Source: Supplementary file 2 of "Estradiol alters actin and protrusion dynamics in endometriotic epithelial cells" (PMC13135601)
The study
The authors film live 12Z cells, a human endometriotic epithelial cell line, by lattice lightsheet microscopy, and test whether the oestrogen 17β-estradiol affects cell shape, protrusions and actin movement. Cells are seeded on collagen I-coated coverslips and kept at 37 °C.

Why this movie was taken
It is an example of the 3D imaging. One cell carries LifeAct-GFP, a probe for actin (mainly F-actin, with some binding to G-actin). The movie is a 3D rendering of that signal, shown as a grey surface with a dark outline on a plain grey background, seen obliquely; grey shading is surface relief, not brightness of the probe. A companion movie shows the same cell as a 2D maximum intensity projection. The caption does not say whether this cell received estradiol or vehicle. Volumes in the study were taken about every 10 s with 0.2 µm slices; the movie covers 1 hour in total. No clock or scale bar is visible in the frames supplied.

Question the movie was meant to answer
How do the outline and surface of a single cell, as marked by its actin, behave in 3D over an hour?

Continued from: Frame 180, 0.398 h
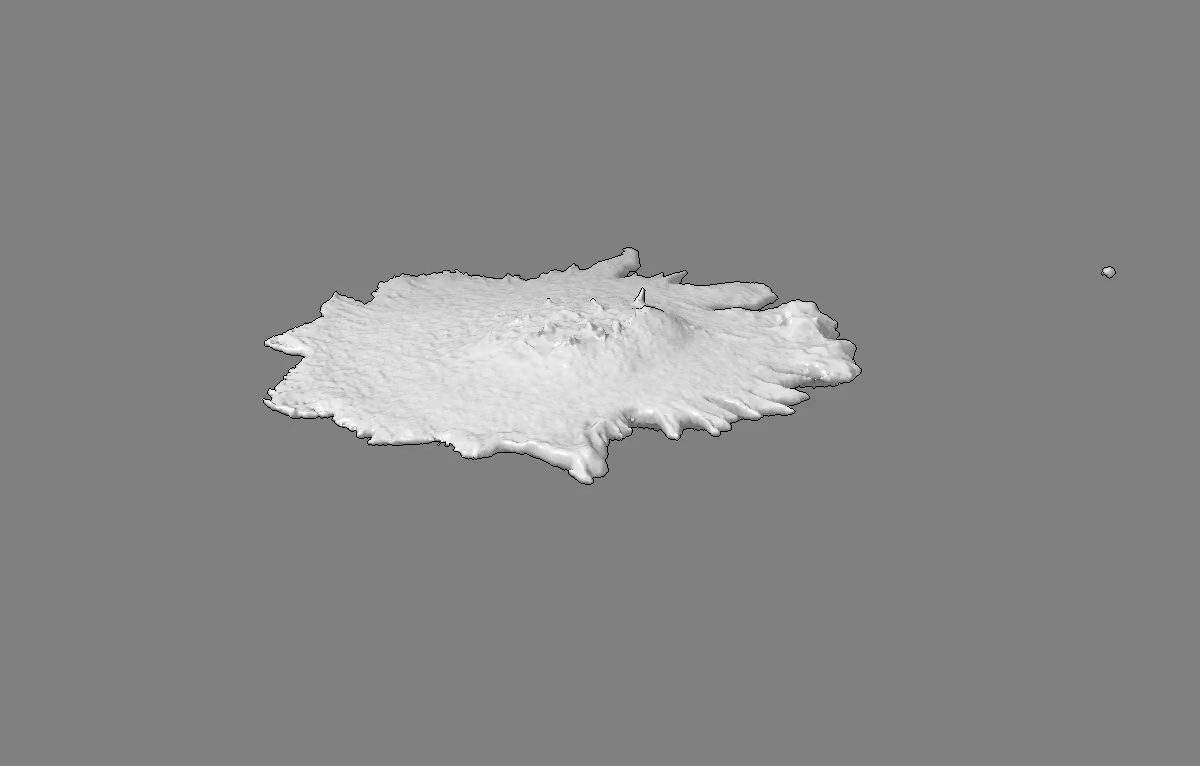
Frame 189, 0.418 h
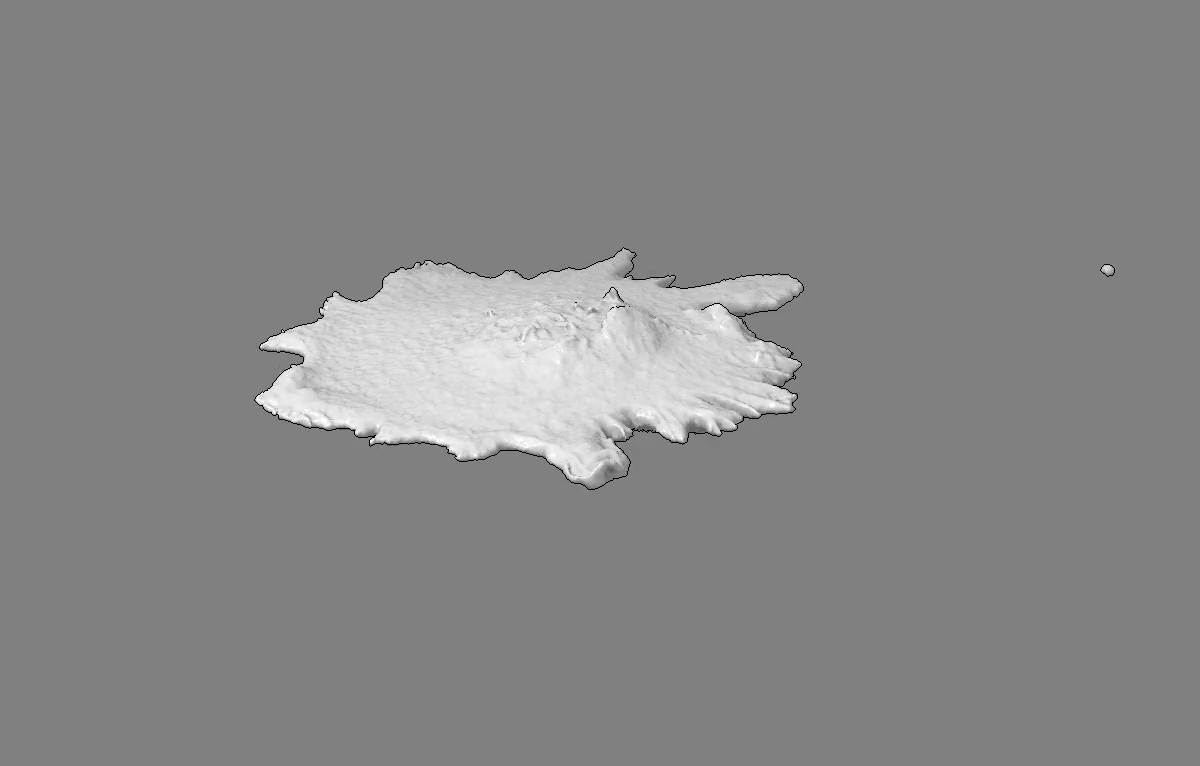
The cell now hauls in its failed fan while its body shifts the other way, toward the old lamella. The fan's tip retreats steadily, perhaps faster late on; its raised folds collapse and blunt teeth remain, as expected if myosin II pulls on an edge released from all but a few adhesions. The summit spike, pits and mound crest drift together away from it, the first sustained body shift in this stretch. Released tension probably lets the body follow the better-anchored end, though rearward cortical actin flow could also carry surface features.

The old lamella's near corner edges forward only slightly and its notch stays, so this is not yet committed migration. Beside the retreating fan, the far finger's tip keeps gaining ground and now reaches as far as the fan, so protrusion and retraction are controlled locally, even on one flank. The near lobe widens from a point into a foot with a folded tip, probably renewed branched-actin growth that is only partly attached. The summit spike shortens, its nature still unresolved.

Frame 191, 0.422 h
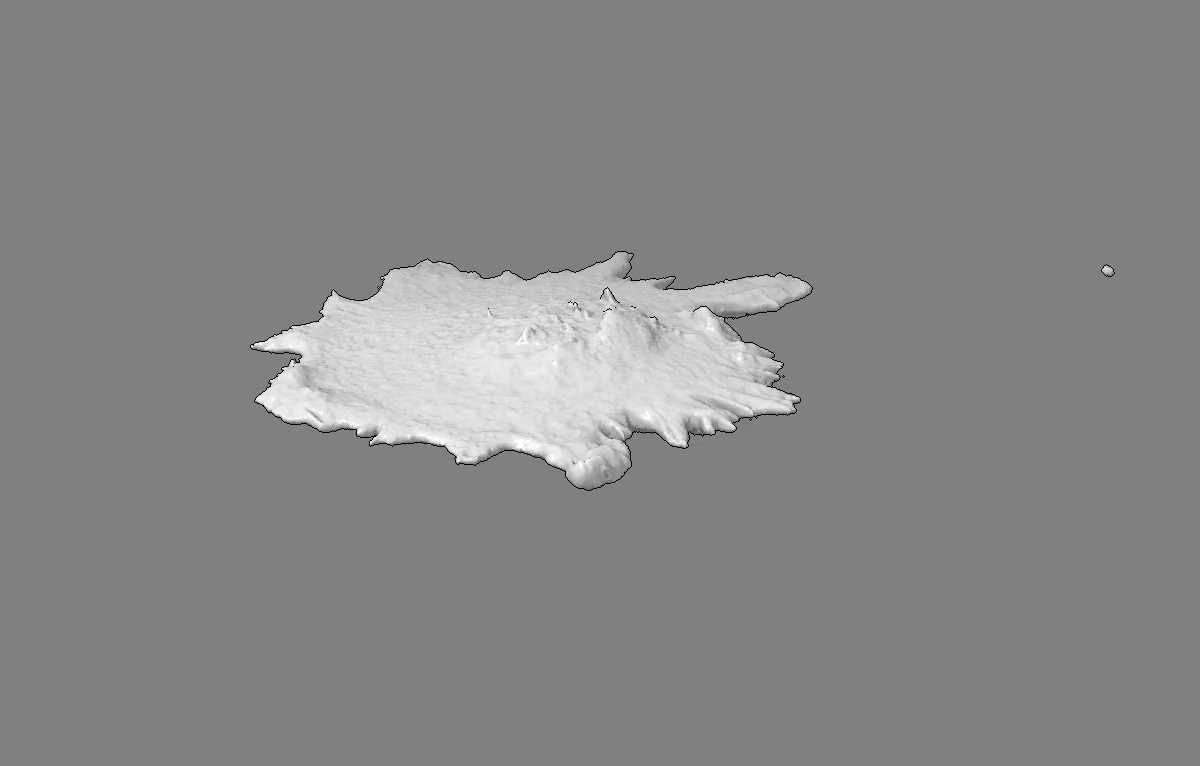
The cell keeps hauling in its failed fan, but only along part of the rim. Over these roughly 20 seconds the teeth nearer the far finger pull back, and the raised fold behind them moves toward the body, while the longest tooth on the near side keeps its reach. That tooth's adhesion probably still holds against myosin II as its neighbours yield.

Right beside the retreating teeth, the far finger gains a little more length and now outreaches the fan. At the opposite end, the old lamella's far point also extends slightly while its near corner stays put. The summit spike continues its small drift toward the old lamella, so the body shift is slow and unfinished.

The near foot narrows along one flank, and its folded tip rounds into a smooth knob, mostly in the second half of the interval, without reaching farther. A poorly attached lamellipodium curling back on itself fits best; a bleb is possible, but the lack of outward growth argues against it.

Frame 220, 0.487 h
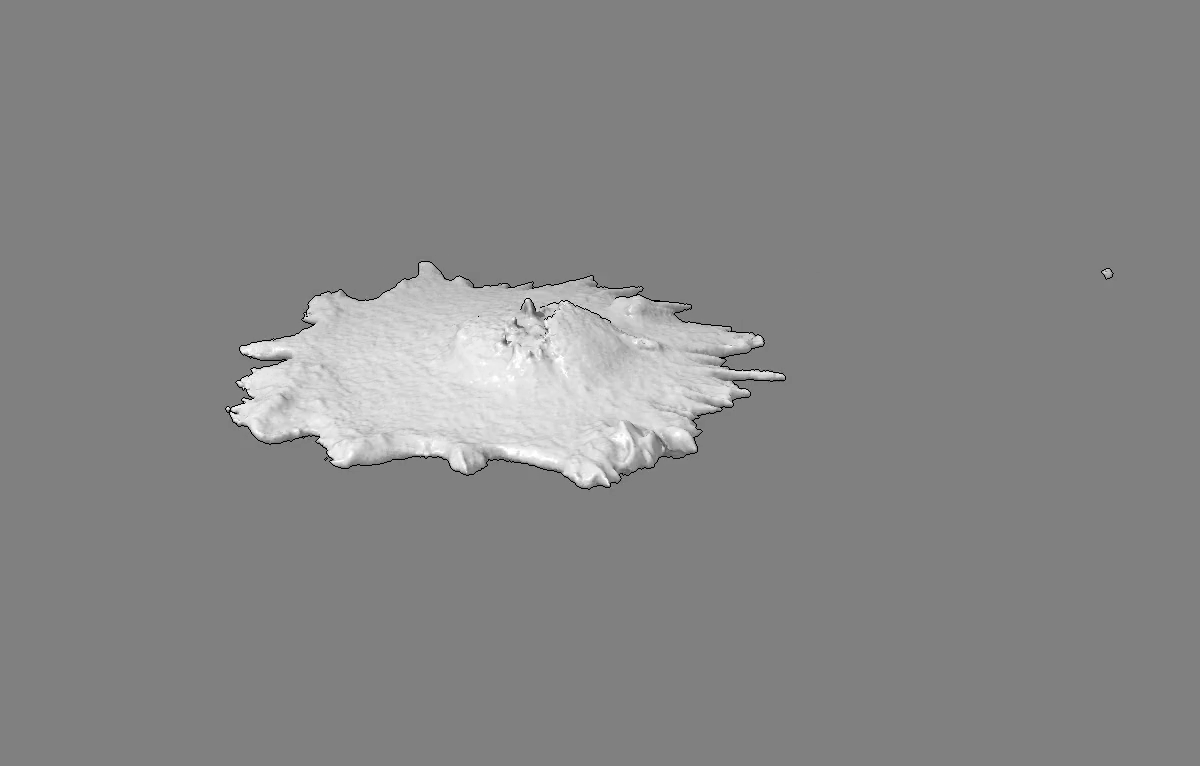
The cell now moves as a unit toward the old lamella, turning the earlier hint of body shift into sustained translocation. Over nearly five minutes the mound and its surface spikes drift that way together and the outline's centre moves about 5 µm, while the old lamella's near corner and adjoining margin push forward about 3 µm and the rear draws in about 8 µm. This fits adhesion at the leading side and myosin II contraction drawing in the rear. Since the mound itself moves, with the actin-poor nuclear oval beneath it in the companion projection, cortical flow alone is unlikely.

The far finger holds its length for about two minutes, then collapses over the rest of the interval, probably once its tip adhesions fail. The fan's longest tooth also yields, so the anchorage I inferred there was temporary. About halfway through, a thin thread emerges from the rim near the fan's former reach, probably a retraction fibre, though a filopodium is possible.

The near foot's knob broadens into upright folds that fill the bay beside the fan, favouring ruffling over a bleb. Summit pits gather into a ragged cleft beside a different, growing spike, so the upright spike I was following is not one lasting structure.

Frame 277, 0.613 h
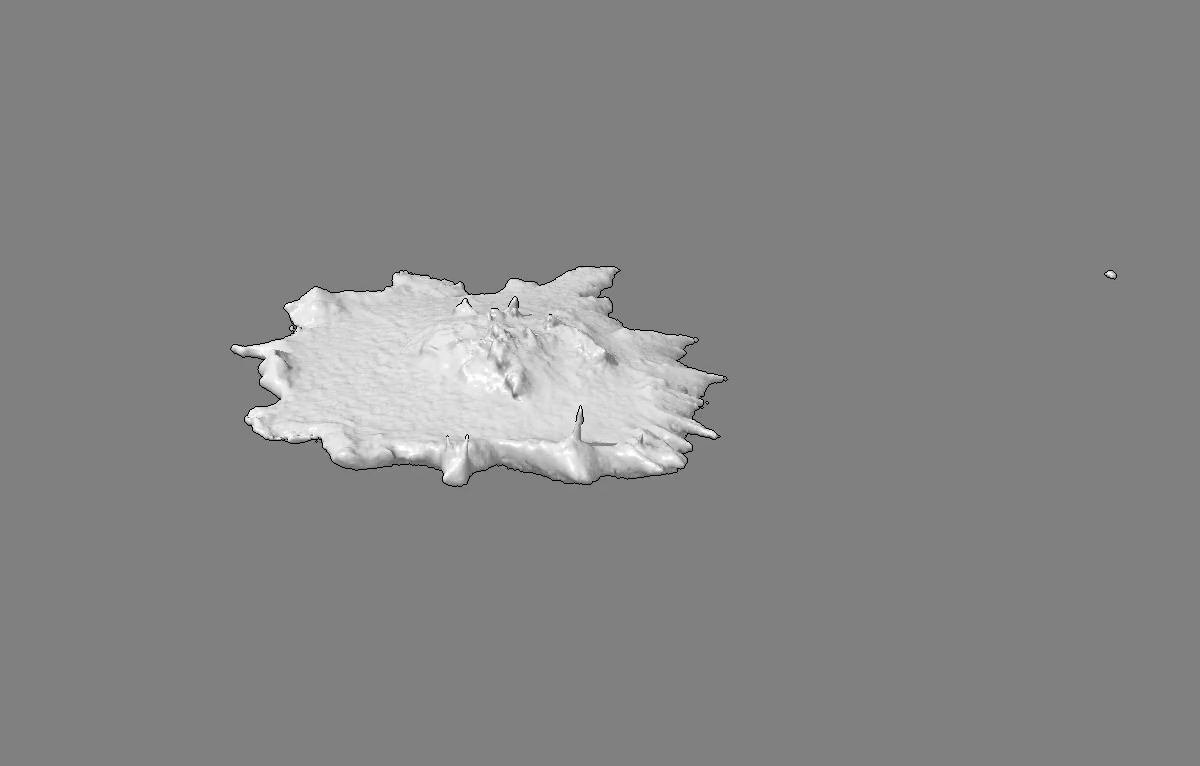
The cell pauses its translocation for most of these nine and a half minutes by protruding again from the flank it was withdrawing. A broad lobe grows out around the thin thread within a minute or two, then tapers and lengthens until about four and a half minutes in, as expected of branched actin extending an edge that narrows as its sides are pulled back. It then retracts, fastest in the last three minutes, leaving several teeth; its tip probably never anchored firmly. Meanwhile the old lamella's margin gains nothing, and the mound soon stops after a small further shift.

The summit's sharp step breaks up by about the midpoint as the crest lowers into scattered ridges and spikes. Small dorsal protrusions or patchy LifeAct signal could both produce this relief.

Late on, a far lobe lengthens next to a new bay. The near foot's folds smooth into a thick, raised rim, from which slender upright spikes finally appear, perhaps filopodia or ruffle tips lifted off the collagen.

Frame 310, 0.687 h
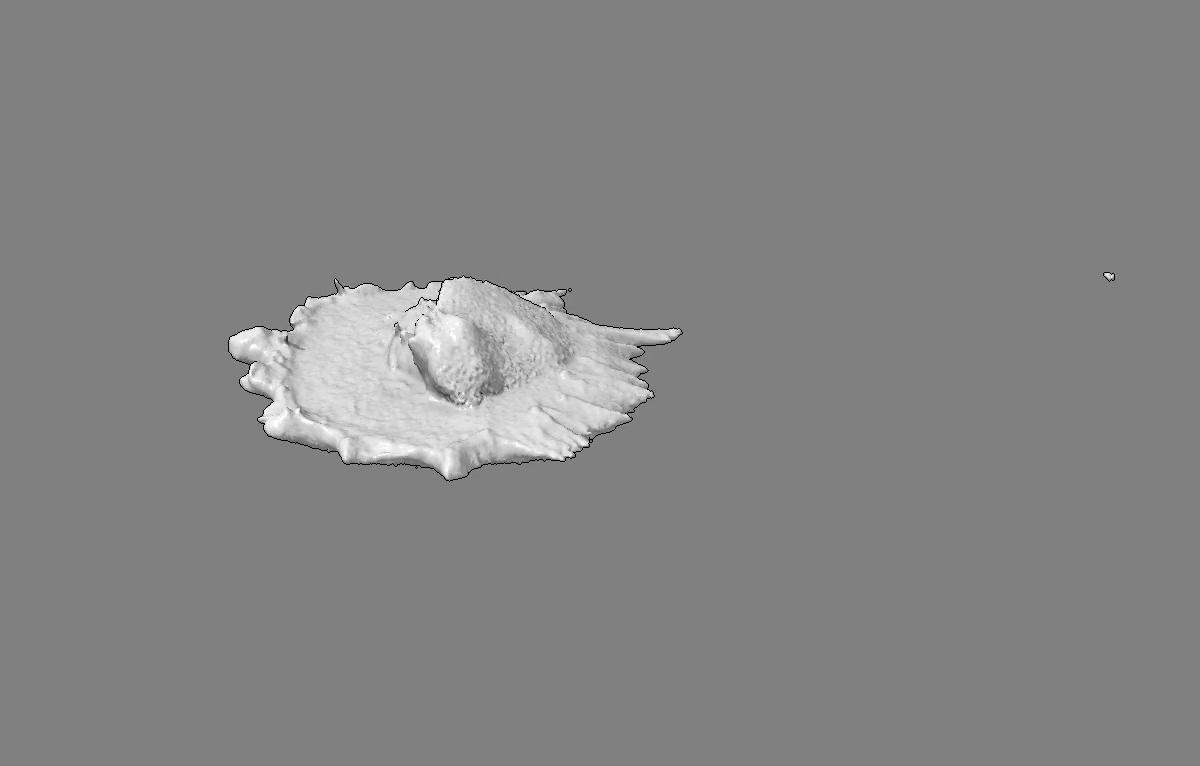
The cell is compacting: in five and a half minutes its footprint falls from about 2,150 to 1,760 µm² as it draws in the flank that had just protruded, while the old lamella holds its ground without advancing. The failed lobe's teeth pull back mostly in the first two and a half minutes, then more slowly, and long parallel ribs run from the new rim toward the body, probably actin bundles or folds under myosin II tension. The far lobe shrinks too, and the outline rounds. The old lamella's spikes thicken into blunt, folded lobes, suggesting ruffling without new adhesion.

The broken summit grows over about three minutes into a tall, closed dome. Cell body volume may be pushed upward as spread area falls, but the dome's granular surface also suggests weak apical LifeAct signal now crossing the rendering threshold; the companion projection brightens around the nucleus at this time, which would help. The crest's earlier lowering may therefore have been partly missing surface. A single bleb usually stops swelling within 10–30 seconds (PMC4632591).

In about the last minute, a slender process extends from the far side of the retracting rim; its tip gains ground, so retreat around it explains only part of its length. The foot's upright spikes vanish early, so they were transient.

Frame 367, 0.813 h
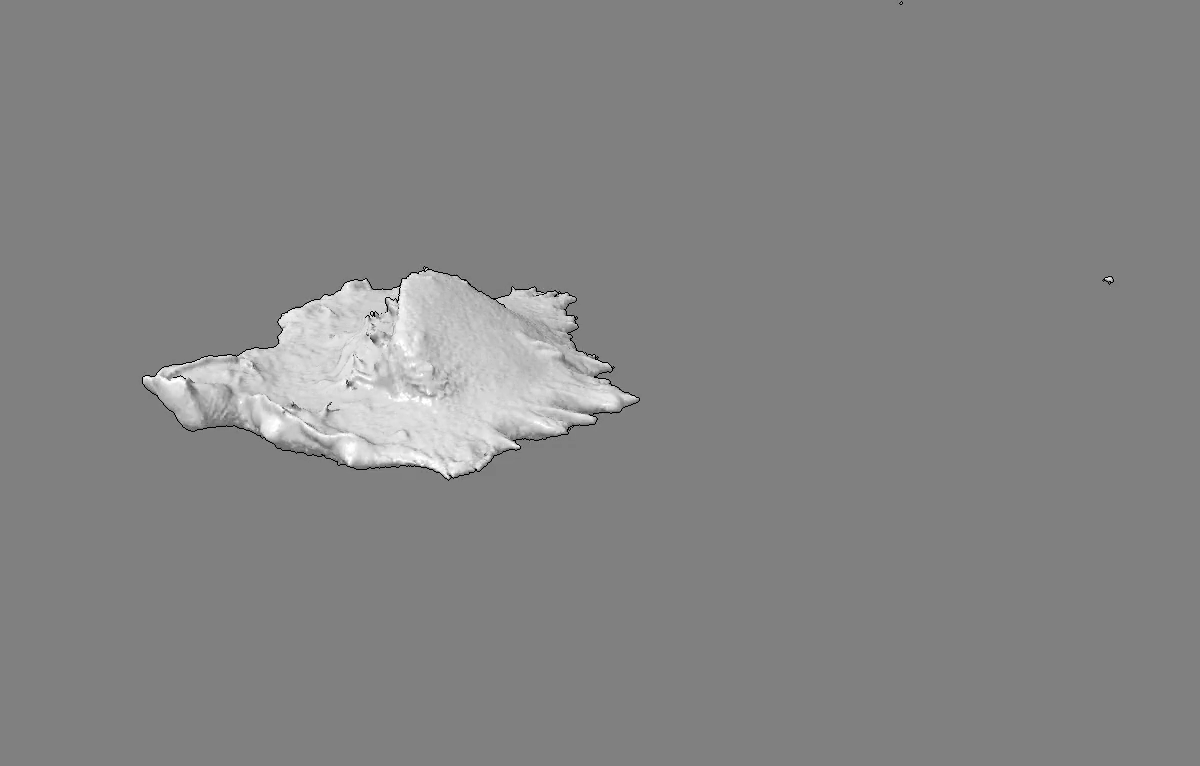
The cell resumes translocation by re-extending the old lamella. Over nine and a half minutes the front gains about 9 µm, the rear follows by about 7 µm and the outline's centre moves about 4 µm. The old lamella's two blunt lobes merge into a rounded knob, which lengthens slowly on a broadening base and frays into ruffles. In about the last minute and a half it surges into a long arm with a raised, folded rim. A bleb could explain the knob, but its conversion into folded sheets favours branched-actin protrusion, still only partly attached along that rim.

The mound's crest drifts the same way. At the opposite rear, the slender process holds for about two minutes, then is lost within about a minute and a half, probably after adhesion failure, and the rim pulls in until roughly six minutes. Several points then creep outward again, so the rear is not committed to retracting.

The footprint keeps falling to about 1,600 µm², then recovers as the arm extends. The summit dome first rounds up, then shrinks over about five minutes into a sharp, pitted step, so it is tallest while the cell is most compact and falls as it respreads; a real loss of height is likely. The returning pits, over the nucleus, suggest that weak apical LifeAct signal contributes too.

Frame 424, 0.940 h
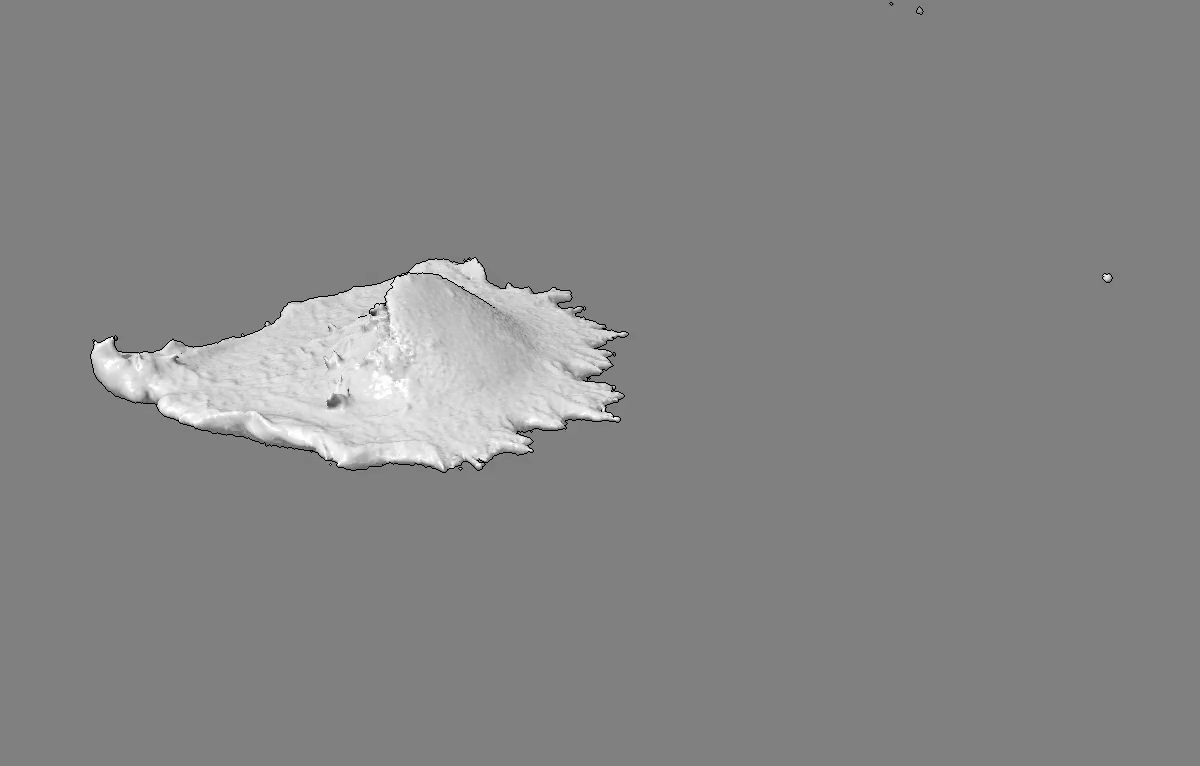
The cell is now elongating toward the old lamella rather than moving as a whole. The leading arm gains about 5 µm over these nine and a half minutes, while the mound shifts only slightly, by 1 µm or so. The rear keeps its reach and splits into many parallel teeth, probably adhesion sites or retraction fibres still resisting myosin II.

The arm's tip first rears up into spikes, then forms a cup, folds over and ends as a curled hook. Repeated lifting while the edge still advances suggests branched-actin ruffling with poor tip attachment. The cup resembles a macropinocytic ruffle, but no uptake is visible. Behind the tip, the far-side bay fills into a nearly straight margin, and a brief raised fold there flattens within about a minute, consistent with lamellipodial spreading that stabilises the arm.

Behind the mound, an upright spike lengthens for about six minutes, then gives way to a broader sheet, perhaps a filopodium-like projection incorporated into a ruffle. The summit step persists, while a separate dark pit enlarges near its base, its origin unresolved.

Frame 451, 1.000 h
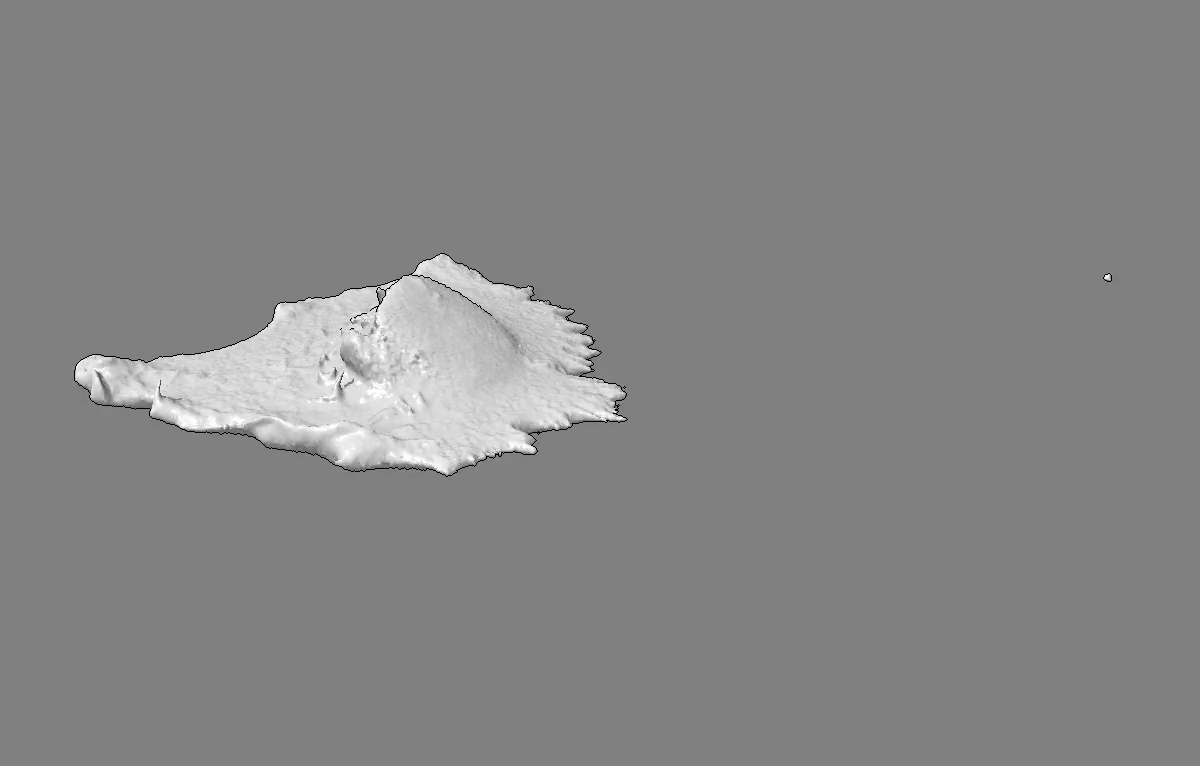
The cell ends the recording still elongating toward the old lamella, with its rear only partly releasing. The arm's hook uncurls over about the first two of these four and a half minutes without the tip gaining much ground; the tip then pushes out as a blunt finger and stalls in the last minute. This fits a ruffle folding down before branched actin extends it again, though firm attachment isn't shown. Teeth at the near side of its base curl into a small upright fold beside a thick ruffled rim. The far margin bows inward between the tip and a sharpening corner, so it was less stable than I suggested.

At the rear, the far-side teeth shorten while the near-side teeth hold, probably because adhesions release unevenly under myosin II tension. The mound barely shifts in this stretch, but measured from the first frame the cell's centre now lies about 28 µm toward the old lamella, so the cell has migrated in bouts, despite constant turnover at its edge.

The old pit fades as another hollow or rounded bulge enlarges nearer the step, again suggesting unstable apical LifeAct signal.

